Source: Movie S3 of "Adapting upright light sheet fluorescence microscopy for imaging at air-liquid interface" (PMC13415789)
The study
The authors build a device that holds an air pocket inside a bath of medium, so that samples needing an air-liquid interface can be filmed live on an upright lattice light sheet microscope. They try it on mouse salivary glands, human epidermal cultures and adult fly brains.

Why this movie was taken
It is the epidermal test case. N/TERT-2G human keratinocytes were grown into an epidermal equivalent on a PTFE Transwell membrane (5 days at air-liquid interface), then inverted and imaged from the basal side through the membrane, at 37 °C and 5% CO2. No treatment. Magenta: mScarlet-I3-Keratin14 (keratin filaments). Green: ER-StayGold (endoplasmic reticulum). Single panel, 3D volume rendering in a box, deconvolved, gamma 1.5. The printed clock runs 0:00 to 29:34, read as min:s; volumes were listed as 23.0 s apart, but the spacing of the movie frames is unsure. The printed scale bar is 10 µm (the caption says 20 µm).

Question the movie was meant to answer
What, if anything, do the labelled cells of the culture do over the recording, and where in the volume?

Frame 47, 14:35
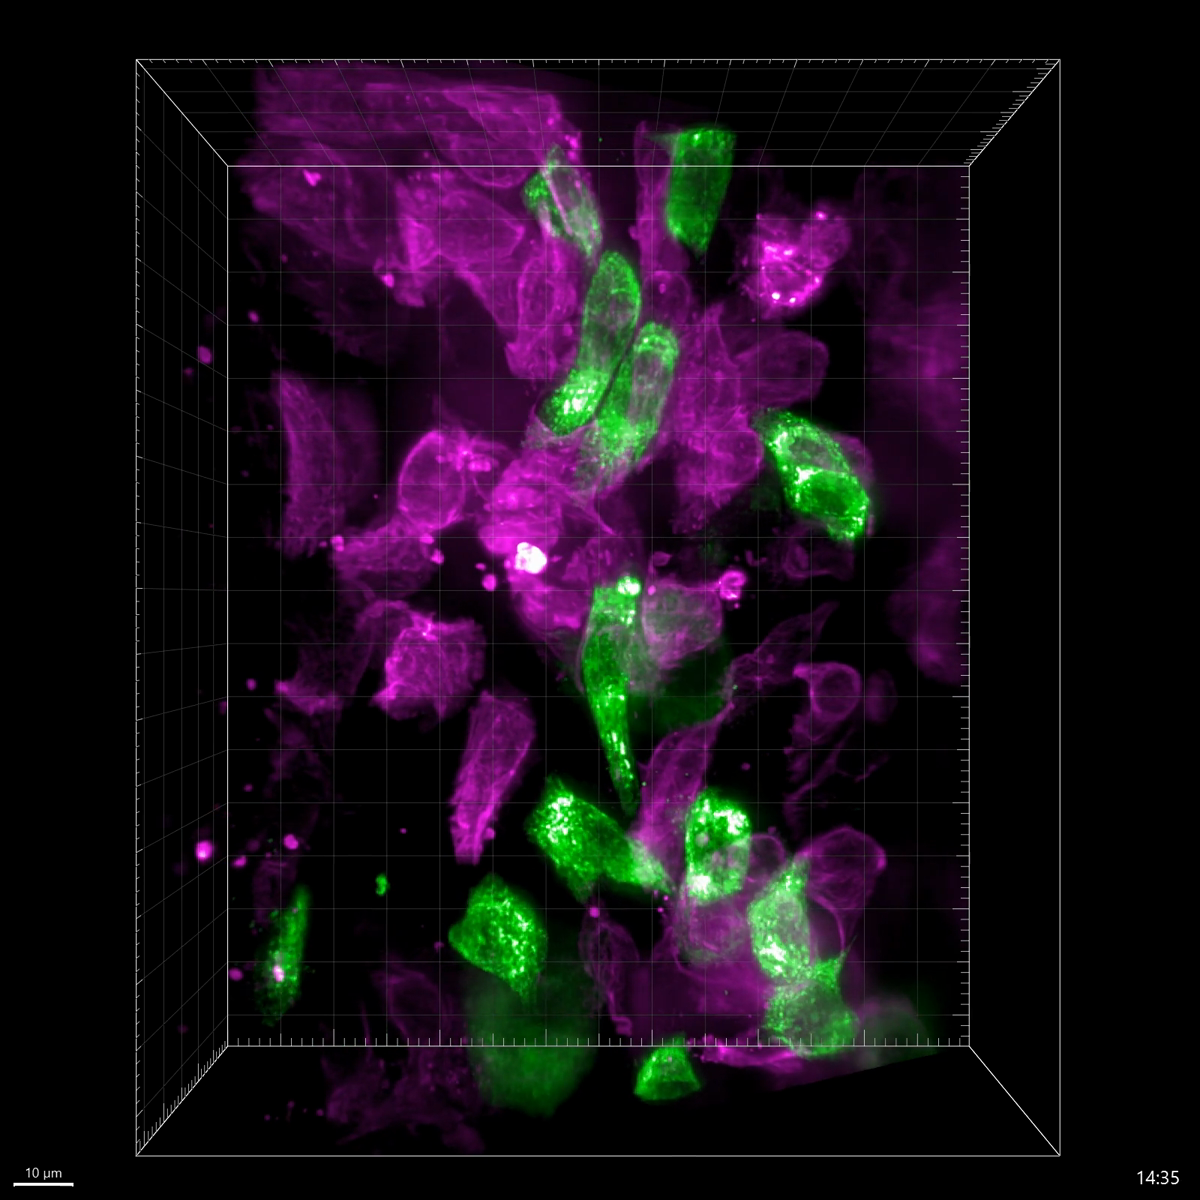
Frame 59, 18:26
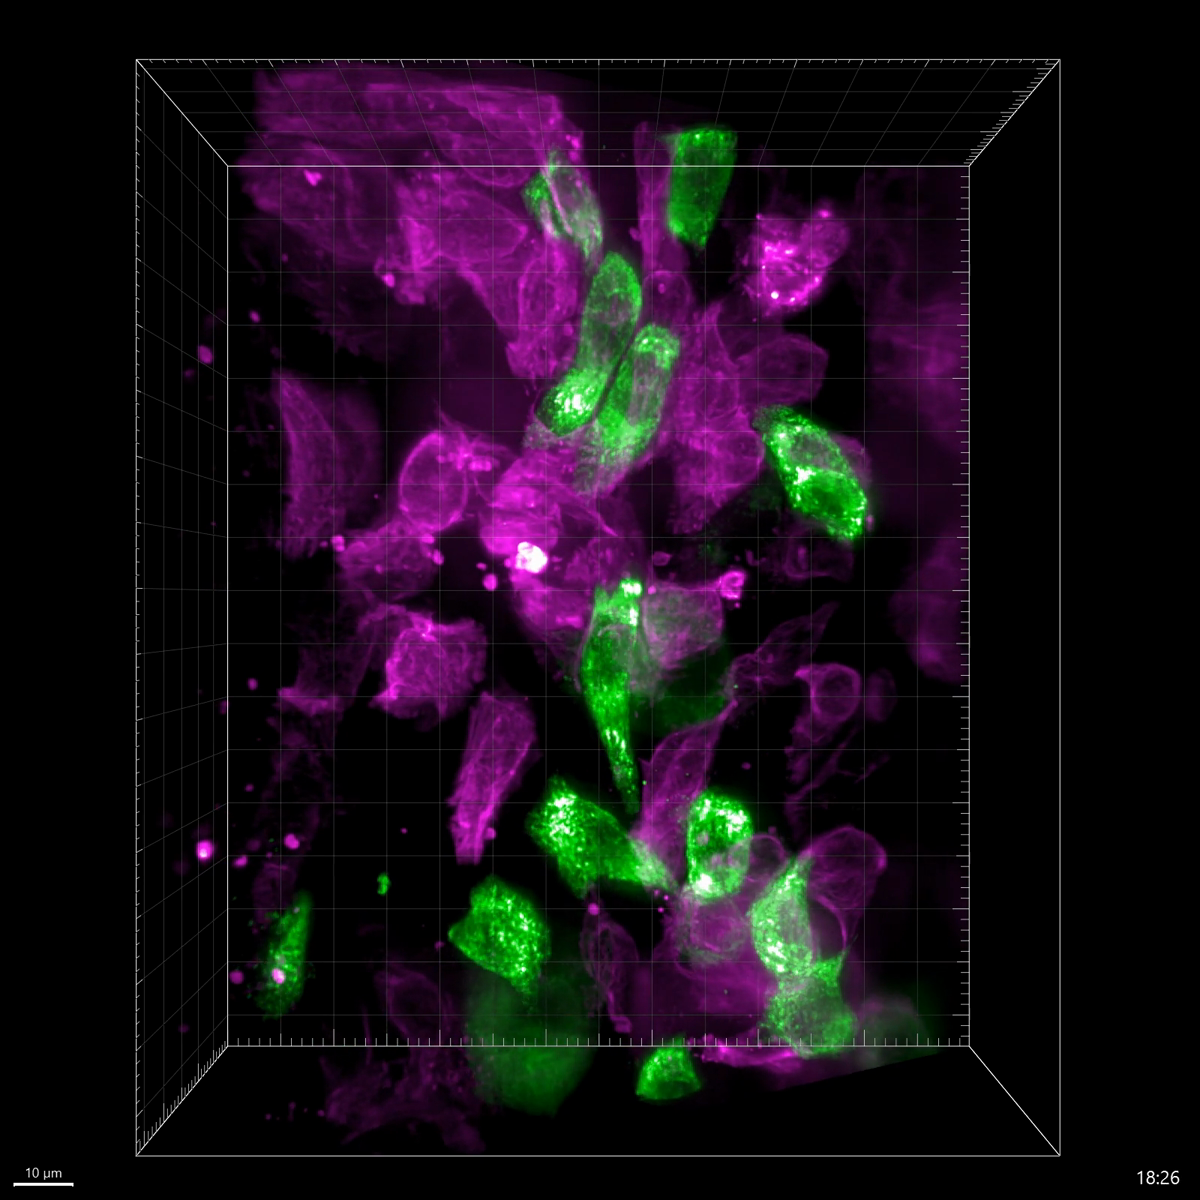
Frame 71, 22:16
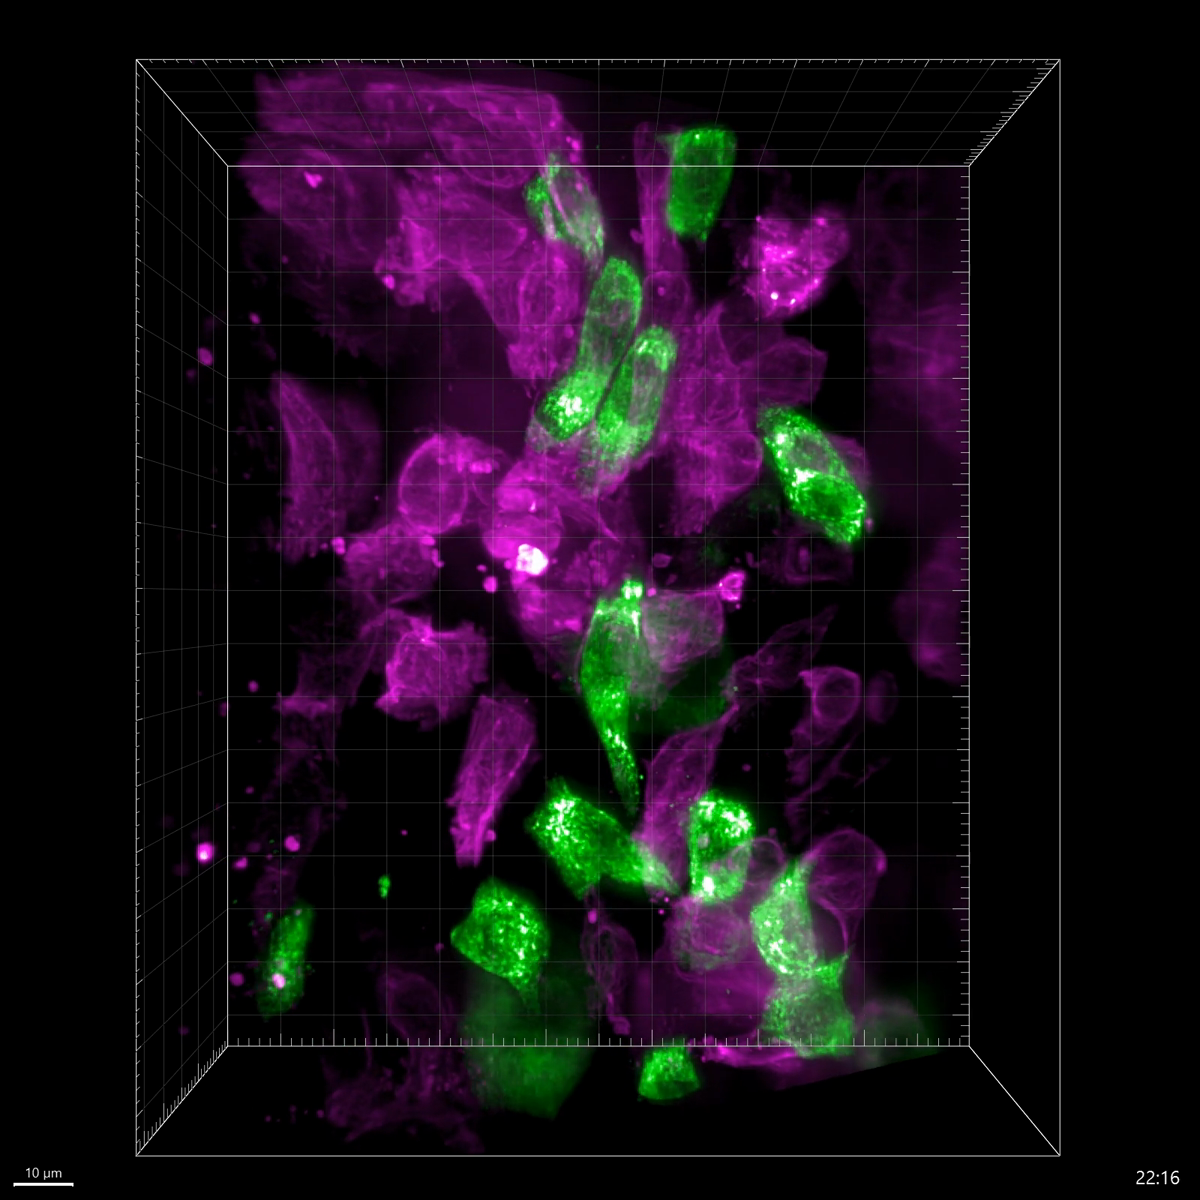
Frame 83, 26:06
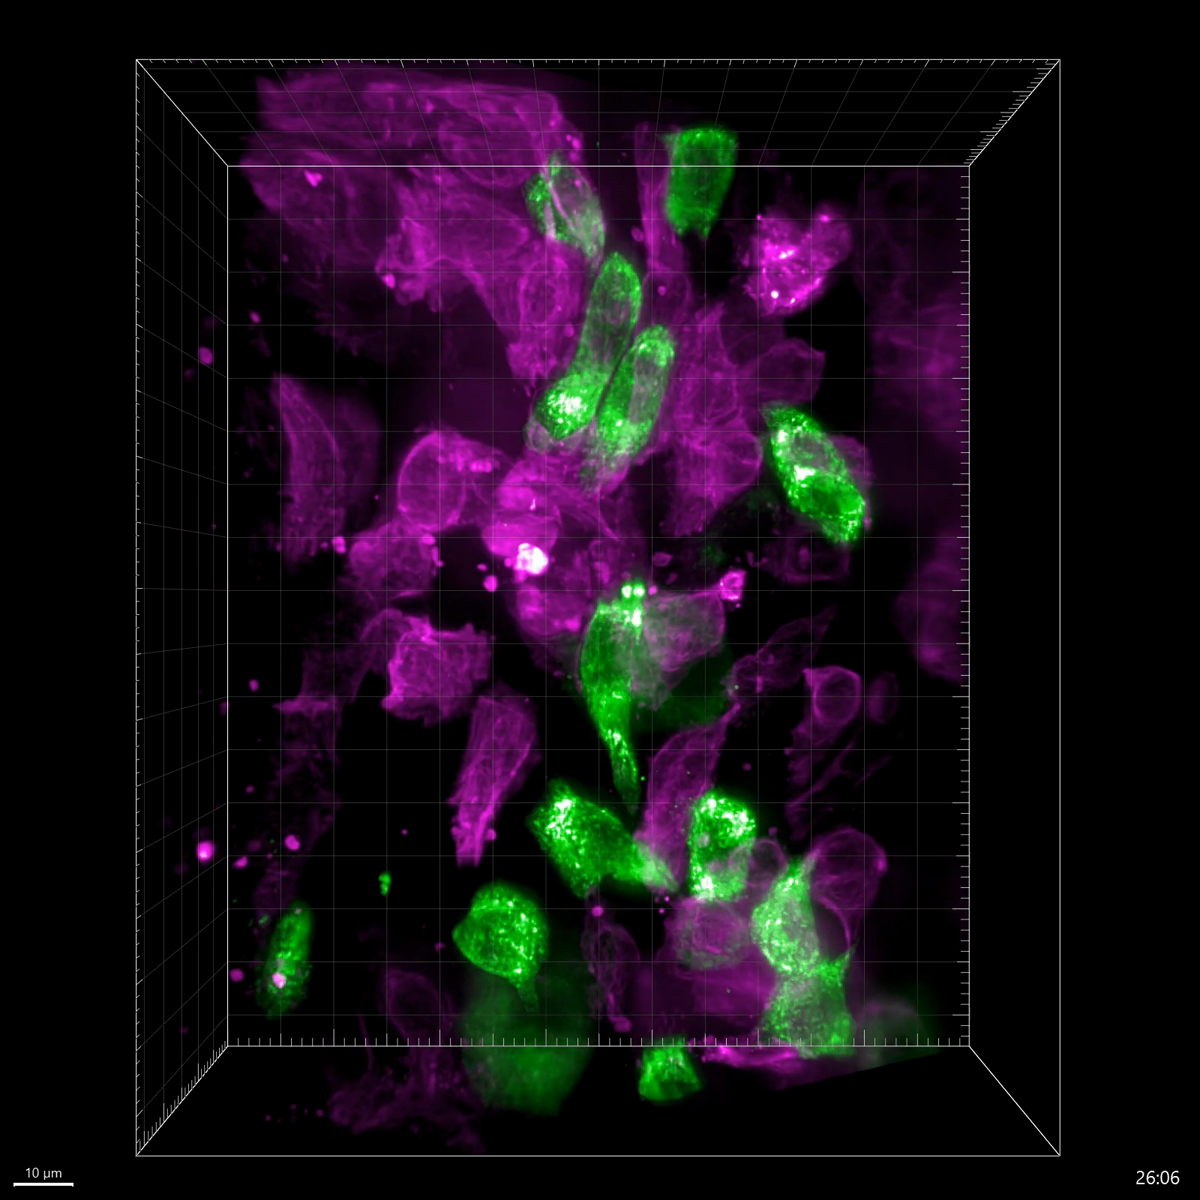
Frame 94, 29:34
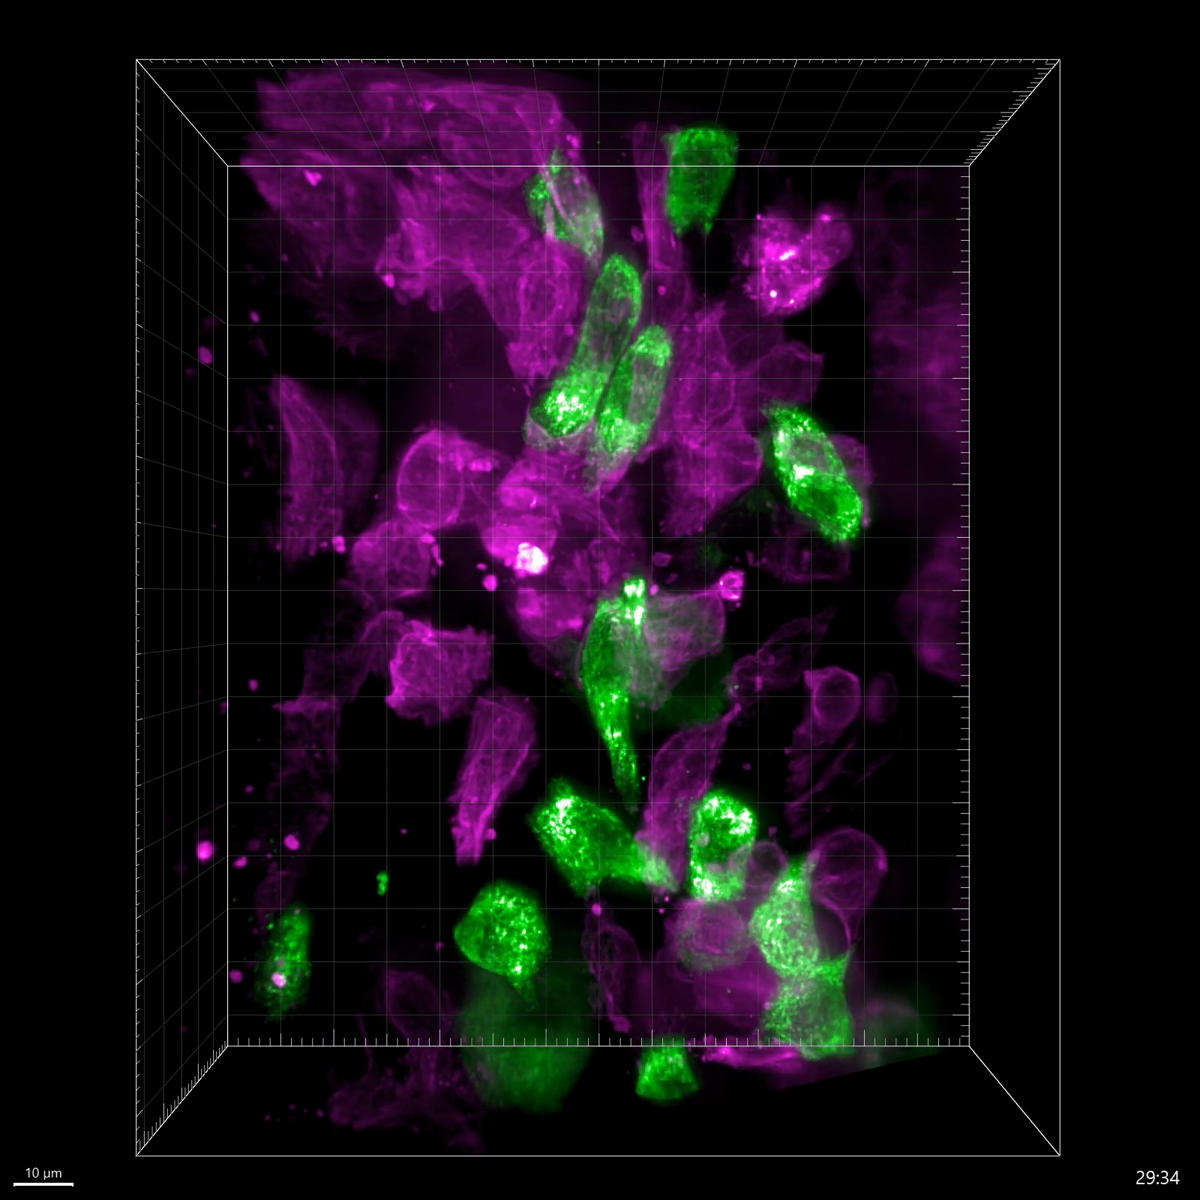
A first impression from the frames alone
Paired ER-labelled cells trade basal space: one base broadens into a blunt lobe as the other narrows. Frames show one cell's tapered base becoming broad and ER-rich while its partner's base thins and the dark seam between them becomes clearer. Basal delamination in epidermis is known to involve shrinking of the basal foot with neighbours filling the space, so this could be an early stage of that, or a pair of sister cells shifting against each other. The delamination reading is inference; the layer cannot be read from a fixed-view rendering.

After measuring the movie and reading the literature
One skin cell end widens, neighbour's narrows
In one pair of living cultured human skin cells, the tapered end of one cell spreads into a broad lobe over about half an hour while the matching end of its neighbour shrinks to a thin tail, and most of the area lost by the shrinking end is not taken by its partner.

What cannot be tested comes first. There is one pair in one recording, no membrane, adhesion or differentiation marker, no depth slices and no later times. Cause, layer and fate stay open.

What is seen is firm. Two ER-labelled keratinocytes lie side by side. In Movie S4, the same pair followed to 45 min, the left cell's end widens from about 7.3 um at 8 min to 12.2 um at 38 min. The right cell's end narrows from 10.1 um at 11.5 min to 1.6 um at 45 min, at three thresholds. Drift is about 1 um and signal loss under 6%. The turn comes at 10-15 min, no later than the first reader's window opens. The clearer seam does not last: the bodies overlap later.

"Trading" is only partly right. Of the area lost by the right cell, 8-12% is left cell by about 28 min and 16-18% by 45 min, in 12 of 12 analysis settings. So most of the loss goes elsewhere. Against complete independence, up to 26% of the left cell's gain by 28 min, and 24-43% by 45 min, was formerly right cell. The opposed widths are two slow trends; detrended correlation is -0.19.

"Basal" is doubtful. Comparing perspective and flat views places the two ends of each cell within about 3 um in depth, over 26-28 um, and the fit recovers planted depths. With the scan angle that matches the rendered box, the cells tilt 7-16 degrees from the membrane. The Methods sentence read literally gives 13-24 degrees, but predicts a different box. Both assume a flat, level membrane. Delamination is therefore weakened, not excluded. The tail does resemble the narrow basal process of delaminating mouse cells, which forms over 30-60 min, and delamination has been filmed in a human model.

Other ER cells also change outline: overlap falls in all 9 objects measured, and the pair is not exceptional. The keratin channel gives only weak support for the boundary change.

The source paper already presents this pair: Fig. 3c with an arrow on the spreading cell, Movie S4, and a sentence on extension of the cell body. The partner's narrowing is visible there but not described. What remains new is the measured narrowing and the small share of direct exchange, in one pair. The ordinary account, neighbours remodelling their ends in a crowded live culture, is the most likely at about 50%.

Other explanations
1) Narrowing cell is starting delamination: about 20%. For: 10.1 to 1.6 um wide in about 33 min with a nearly fixed tip; mouse delaminating cells show a narrow basal process over 30-60 min. Against: inferred tilt of only 7-24 degrees; no seen detachment or upward move. Missing: layer, adhesion, K10, later times. 2) Direct competition or tug between the two (sisters or not): about 20%, raised from 10%. For: similar onset and opposed trends (rho -0.92), and 24-43% of the left gain was right cell by 45 min. Against: 82-84% of the right cell's loss goes elsewhere; detrended correlation -0.19. Lineage cannot be read. 3) ER redistribution without boundary change: about 5%. For: no membrane marker, and the keratin check is weak. Against: ER fills the ends to a sharp outline. 4) Rotation, drift, focus or rendering: about 5%. Against: opposite changes side by side, small drift, two renderings; a slow roll of one cell is not fully excluded. Light or mounting stress as a cause is untested: no unexposed control exists.

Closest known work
Nearest opened: PMC13120672 (passages): live mouse embryonic epidermis, rare delamination over 30-60 min with a narrow basal process. Same: tail-like narrowing on a similar time scale. Differs: mouse, side view with a known basement membrane; here orientation and fate unknown. PMC13415789 (source; passages and one long section): the same cells, extension stated, narrowing shown. PMC13759492 (passages): live human epidermal model, basal cells lose matrix contact and move up; actin label, early culture. PMC8163813 (passages): mouse explants, delamination followed by nuclei. PMC5849617 (passages): Dsg1 and delamination in early human cultures. PMC7099034 (not opened, search opening only): granular cell shape in a human epidermal equivalent. Left as new: only the measured narrowing of the partner and the measured small share of direct exchange, in 1 pair.

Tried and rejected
Whole-cell watershed failed after about frame 90 of S4, so whole-cell areas were dropped. Depth fits with a wrong patch were unstable or implausible; a check gave errors of 8-20 um before the tip patch was removed. Red-channel edge tracing failed; the dark-area measure is weak and non-monotonic. Outline overlap for 9 ER objects gave 0.57-0.82 by the last frame for all 9, including merged objects, so the field holds no still control and the pair's object (0.63) is not exceptional by this measure. Full trade of space between the pair: rejected as the main account; complete independence is also not shown. Literal Methods angle: rejected by box ratio but carried as an alternative.

